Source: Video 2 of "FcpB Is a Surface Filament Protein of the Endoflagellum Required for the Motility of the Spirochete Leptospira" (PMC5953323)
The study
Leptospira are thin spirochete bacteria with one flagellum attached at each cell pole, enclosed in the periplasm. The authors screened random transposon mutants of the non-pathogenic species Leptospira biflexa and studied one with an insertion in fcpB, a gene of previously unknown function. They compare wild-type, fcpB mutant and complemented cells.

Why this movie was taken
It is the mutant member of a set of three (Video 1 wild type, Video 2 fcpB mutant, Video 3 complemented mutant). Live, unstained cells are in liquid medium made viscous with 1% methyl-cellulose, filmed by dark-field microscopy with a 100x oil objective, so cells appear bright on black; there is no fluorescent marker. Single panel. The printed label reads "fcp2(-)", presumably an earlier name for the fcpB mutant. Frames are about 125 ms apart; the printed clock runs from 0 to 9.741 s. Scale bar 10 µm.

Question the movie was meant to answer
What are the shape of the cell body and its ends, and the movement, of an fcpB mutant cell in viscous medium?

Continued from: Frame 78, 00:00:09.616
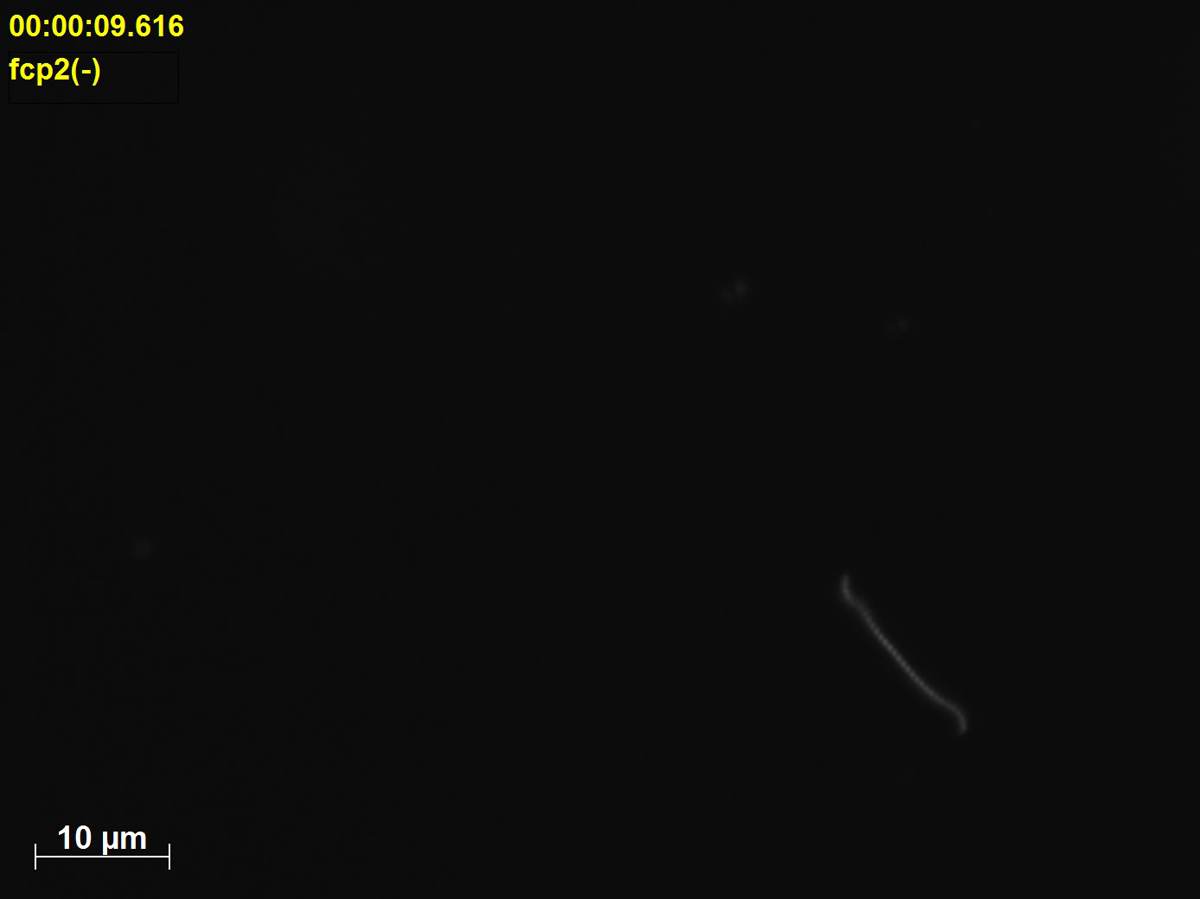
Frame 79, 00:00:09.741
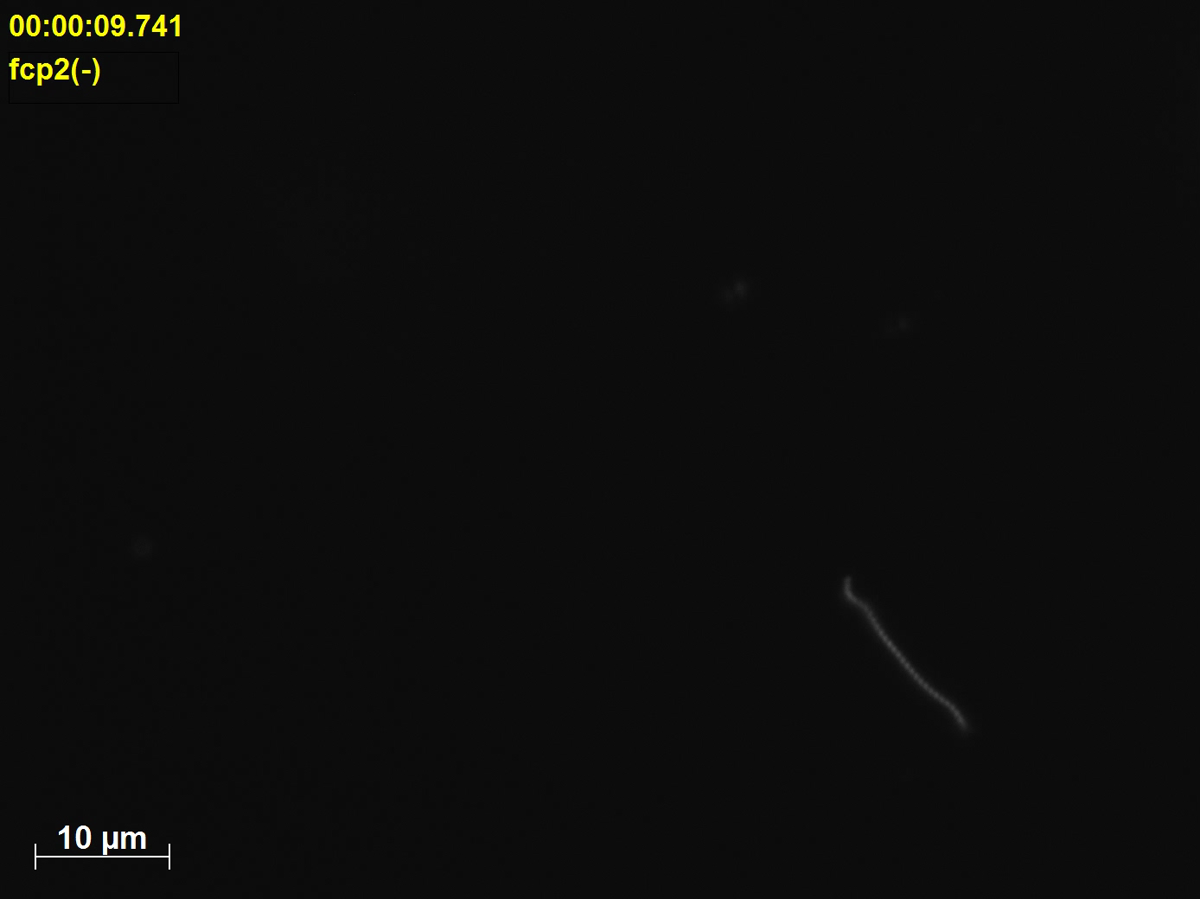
The mutant cell ends the movie still stalled, but its poles are still changing, so it is probably still rolling or flexing under motor torque. Its midpoint shifts by only about 0.2 µm. One terminal hook becomes more sharply angled, while the other opens from a clear curve into a shallow bend with a blurred tip, probably by turning out of the focal plane. The hooks stay on opposite sides of the body.

The opening hook could also be an end straightening before another run, as in earlier restarts, but the movie stops before any advance could show that. The fine helix is resolved along most of the body and close to both bends, so loss of intact fcpB has not removed the basic body coil. What remains missing is a resolved wide spiral at the leading end. One cell filmed at this rate cannot show whether that comes from altered flagellar shape, stiffness or motor output.

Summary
*Leptospira* swims when motors at the two poles turn short periplasmic flagella, which in wild type shape the ends, while the body rolls and its fine helix screws through the medium. This fcpB mutant cell kept its helix and alternated between short runs and stalls. After little headway until about 0.24 s, it ran at about 6 µm/s until about 1.3 s and halted. During that stall it backed up about 1.2 µm near 3 s and slid most of the way back. From 4.74 s it swam back along its axis in four brief runs (about 4.8–5.3, 5.9–6.2, 6.5–7.0 and 8.3–9.0 s), ending stalled about 2 µm beyond its start. In every run the leading end was straight after being hooked, and it hooked again as the cell stopped. This suggests polar motors switching direction, although their rotation was never seen. Rolling is inferred from hooks and bows changing side.

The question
This mutant cell keeps a thin, finely coiled, flexible body about 15 µm long. Its leading end is straight while it travels (1.113, 5.113 and 6.738 s), and its trailing end has a kink or a hook of about 2 µm. Stalled, it usually shows a short hook at each end (9.741 s). Filmed at the same rate, the wild-type and complemented cells show leading ends blurred about 25% wider than the body, as a gyrating spiral would be; the mutant's is no wider than its body. The mutant swims at about 6–7 µm/s in either direction; the wild-type cell's runs average 9–10 µm/s and take it about 25 µm in 8 s. So this cell still swims, but more slowly and with little net travel. One cell of each kind cannot show how general that is.

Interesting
1. Each pole led at least one run, and each was straight when leading. Both flagella may therefore fail to form the spiral yet still allow hooks. In other work, flagella of an fcpB knockout stayed coiled but were about five times less stiff (PMC13144727), which would fit ends bent too weakly to gyrate widely. Confidence is moderate. High-speed imaging of ends with filament stiffness measured in the same strain could test it.

2. The cell swims with no resolved leading spiral, so rolling of the body helix may supply most of the thrust. With striations 0.52 µm apart, 6 µm/s needs at least 12 turns per second. Elsewhere, an fcpB knockout was very slow without methyl-cellulose but not significantly slower than wild type in 0.5% (PMC13144727). The repeat is about 0.6 µm in the other two cells, which may be cell-to-cell variation. Confidence is moderate. A bead on the cell surface would report roll rate across viscosities.

3. The cell travels for only about a third of the movie, but the wild-type cell also stalls often, so stalling itself is probably not the mutant defect. After the first run, every advance heads toward the same pole, and the cell sometimes slips back while stalled. Unequal poles or recoil of the medium could cause this. Confidence is low with one cell. Tracking many cells, including chemotaxis mutants, would separate these.

